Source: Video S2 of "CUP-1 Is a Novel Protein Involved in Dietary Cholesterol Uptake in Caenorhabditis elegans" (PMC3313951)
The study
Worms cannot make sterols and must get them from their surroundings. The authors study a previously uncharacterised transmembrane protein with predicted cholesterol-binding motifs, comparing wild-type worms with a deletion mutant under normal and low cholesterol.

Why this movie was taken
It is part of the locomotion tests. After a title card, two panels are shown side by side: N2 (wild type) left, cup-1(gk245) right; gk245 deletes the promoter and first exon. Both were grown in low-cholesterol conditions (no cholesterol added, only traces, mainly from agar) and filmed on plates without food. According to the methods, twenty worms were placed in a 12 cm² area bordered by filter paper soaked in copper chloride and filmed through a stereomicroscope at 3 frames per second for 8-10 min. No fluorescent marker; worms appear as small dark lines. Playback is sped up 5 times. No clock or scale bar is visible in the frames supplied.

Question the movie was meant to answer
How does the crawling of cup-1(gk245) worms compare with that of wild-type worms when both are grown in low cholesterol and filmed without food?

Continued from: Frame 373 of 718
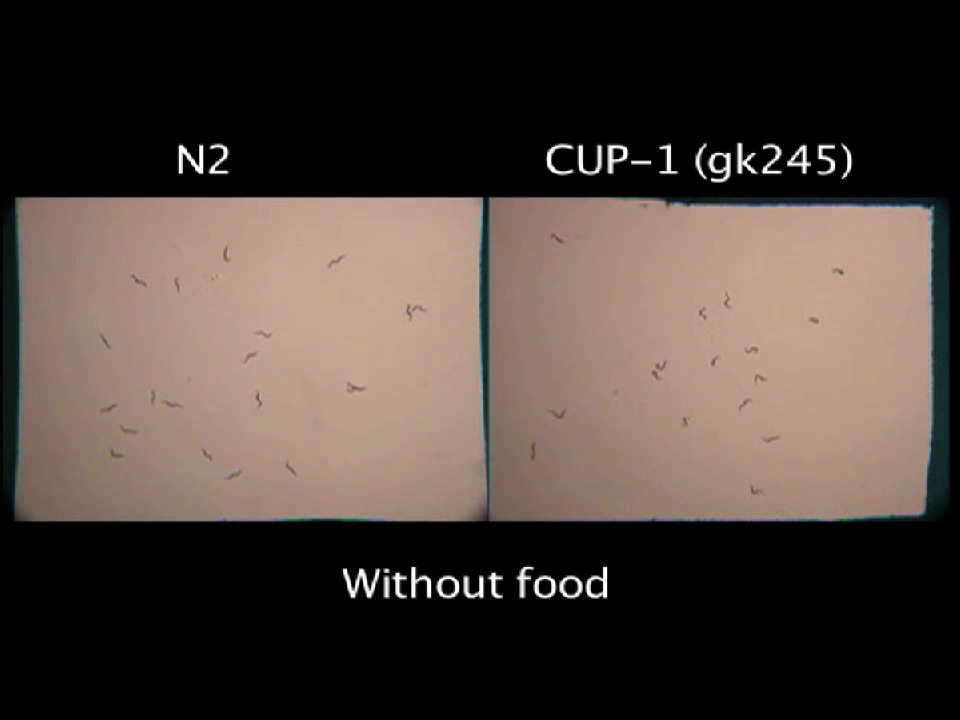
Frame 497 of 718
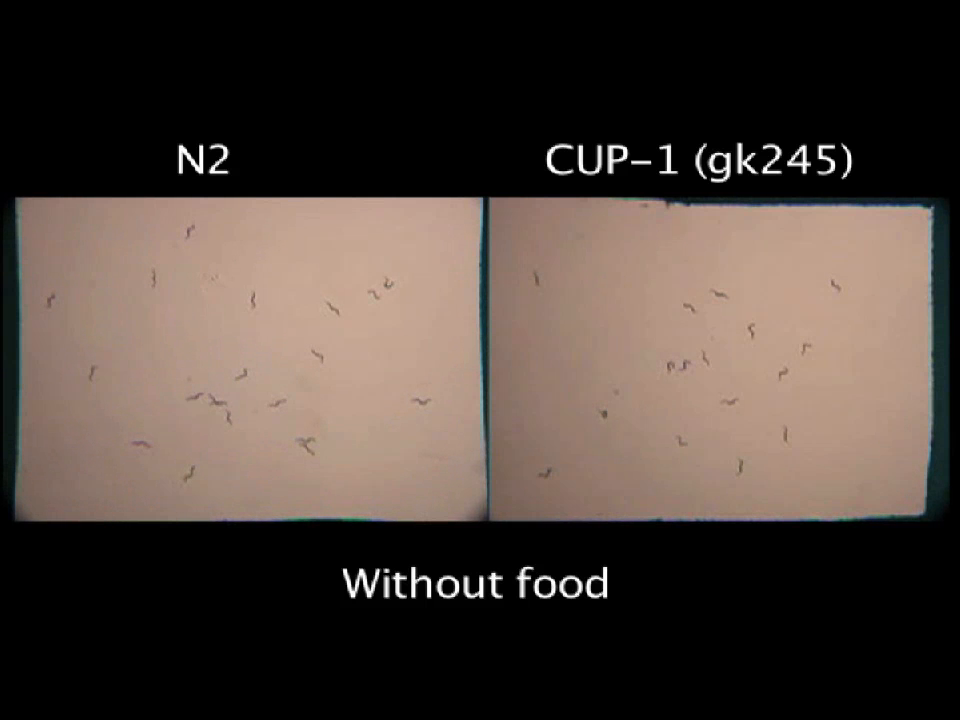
The gk245 worms' stalls look reversible. The two right-hand mutants that had been compact and almost still are now an extended animal and an open hook. Their motor neurons and muscles had therefore not failed permanently, and pausing or a deep turn explains that episode better than locked contraction.

Late in the interval, the mutant below the central group opens from a closed ring into a bent shape, while another to the left tightens from an S into a compact coil. Both change shape with little travel. Two central mutants that lay across each other separate but stay side by side.

The group still occupies mainly the middle of its arena, although the upper-left mutant has moved two to three body lengths. Over the whole interval the mutants' net progress is about 1 body length against about 2.7 in N2. In the closing moments, however, the strains gain similar ground, nearly half a body length each, mainly because the mutants speed up while N2 slow only slightly. The mutants can therefore briefly reach near-normal progress, which argues for variable drive rather than a permanently damaged motor system; the link to sterol is untested.

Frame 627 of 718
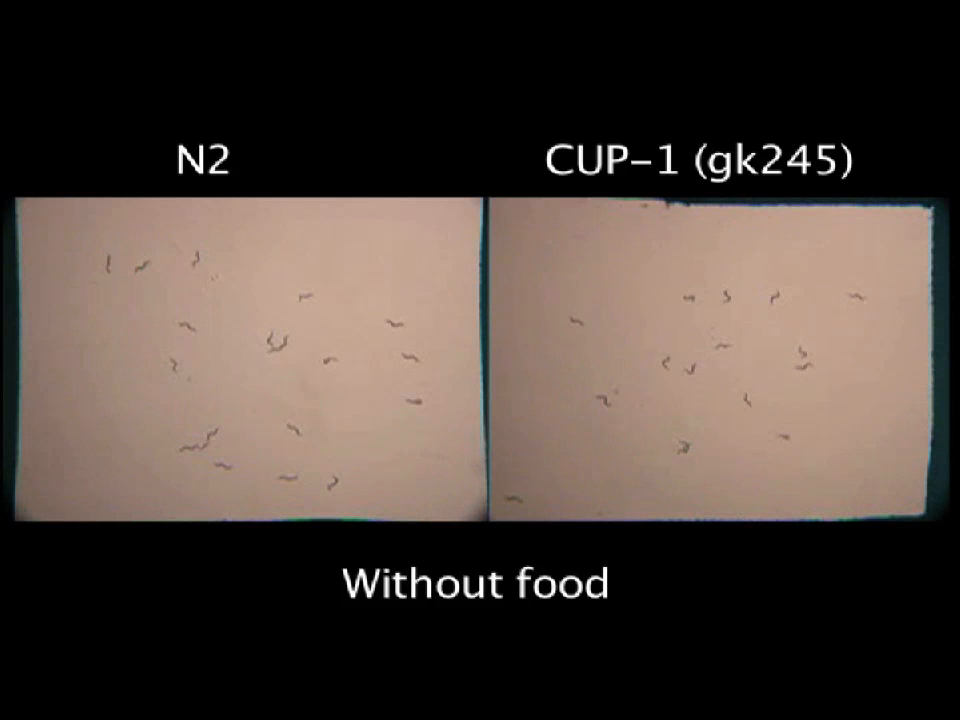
The gk245 worms continue to make and release deep bends with little travel. The mutant left of the central group, coiled at the previous view, has reopened; it crawled out about one and a half body lengths and ends less than one from where it coiled. In the closing moments, another animal opens from a closed ring into a hook and two folded mutants above the group extend into S shapes, all nearly in place. Their muscles can therefore relax and re-alternate, again favouring slow or interrupted waves over locked contraction.

Sustained crawling is still possible in some mutants: the one at the lower left advances nearly a body length in those closing moments and about two across the interval. Most do less well in both respects: their ordinary runs are slower than N2's, and they stall two to three times as often.

The strain gap has reopened. In the closing moments the typical N2 worm gains about 0.6 body length and the typical mutant about 0.3, and across the interval N2 end three or more body lengths away against less than one. A few N2 also gain little ground late on, so a short stall is not by itself a mutant trait. The sterol link remains untested.

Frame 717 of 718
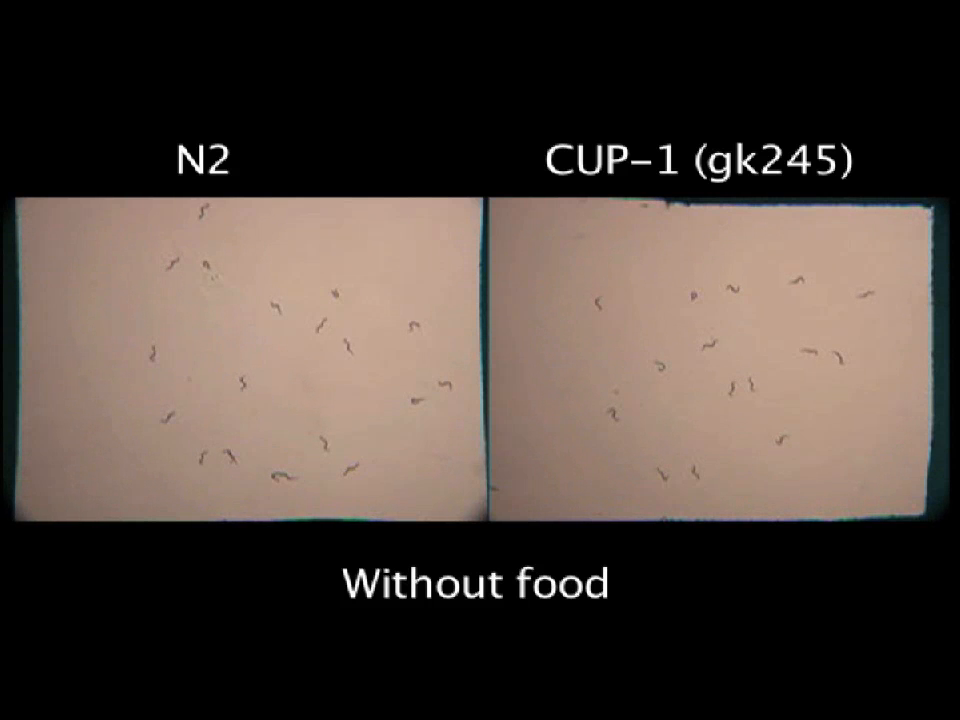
The gk245 worms end the film still crawling, and with the strain gap at its narrowest again. In the closing moments the typical N2 advances a little under half a body length and the typical mutant a little over a third, with wide overlap. Across the whole interval N2 still end about one and a half body lengths away, against about 0.9 for the mutants. Such narrowing is brief and has occurred before, so it is more likely fluctuation than recovery.

Both strains still turn. One N2 curls tightly while others unfold from hooks, and an upper-middle gk245 worm coils near where it lay before. Muscle drive is not failing, because the two crossed mutants below the group have separated and, if matched correctly, each moved one and a half to two body lengths. The lower-left mutant has crawled to the edge of the view, where only one end of it remains visible.

Overall, the movie fits slower runs plus extra stalls in gk245 rather than paralysis or a lost bending pattern. Limited sterol supply to nerve or muscle is one possible cause. However, in the companion recording of worms grown with cholesterol, gk245 lag N2 at least as much, so low sterol in the medium is not needed for the deficit; a rescued strain would be needed to tie it to CUP-1.

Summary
C. elegans* crawls by alternating dorsal and ventral body-wall muscle contractions, driven by cholinergic and GABAergic motor neurons, and pushes these waves against agar. In other studies, worms taken off food search locally for about 15 minutes, with many sharp turns (PMC4358340). Sterol shortage would act more slowly, during growth.

The title card lasts until just before frame 159, when both strains appear with S-shaped postures. From the first moments N2 gain more ground: between frames 159 and 179 the typical N2 worm advances 0.56 body length and the typical mutant 0.23. N2 hold their pace to the end. The mutants fluctuate but stay slower almost throughout; the gap closes briefly around frames 477–497, reopens by 627 and narrows again in the last moments before 717. Between frames 253 and 373, N2 end about 2.5 body lengths away and mutants about 0.7. The central mutants rearrange but do not disperse. Deep bends form and release in both strains.

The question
Grown in low cholesterol and filmed without food, cup-1(gk245) worms crawl at about 60% of wild-type speed in body lengths. They are not paralysed and keep the bending pattern. Following individuals, the deficit has two parts: even the mutants' fastest tenth of runs only match an ordinary N2 run, and they stall more often. Their paths are also less direct. The movie answers the question of crawling speed well, though worms that touch could not always be followed, and at this resolution it does not separate slow bends from less ground gained per bend. It cannot attribute the deficit to sterol or to CUP-1 alone, because it shows no cholesterol-fed pair and no rescued strain.

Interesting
1. The deficit does not need low cholesterol in the medium. In the companion film of worms grown with cholesterol and filmed without food, gk245 worms crawl at only about a third of N2 speed; with food and low cholesterol the ratio is similar, about 0.36. Either the mutants cannot use the cholesterol offered, which would fit the dietary-uptake role later ascribed to this protein (PMC5547113), or the slowness has another origin, such as a linked mutation. Confidence is good that the deficit persists, low on its ranking between conditions, since each film has only about 10–20 worms per strain. Rescue, a second allele and sterol measurements would decide.

2. The gk245 worms are tightly folded about three times as often as N2 (about 11% against 4% of the time), yet sharp changes of direction are only slightly more frequent. Deep bends may therefore last longer or fail to produce a new run. Confidence is moderate, because the worms are small in the image. Higher-magnification, faster filming could score bend rate, omega turns and distance per bend.

3. Individuals vary: the slowest mutant crawls at about a quarter of the fastest mutant's speed, and N2 vary more than twofold. Mutant speed also rises and falls, as at frames 477–497, so behavioural state probably contributes besides any fixed shortage. I am fairly sure of the variation, unsure of its cause. Repeated tracking of the same animals, then comparing sterol content of fast and slow pools, would help.

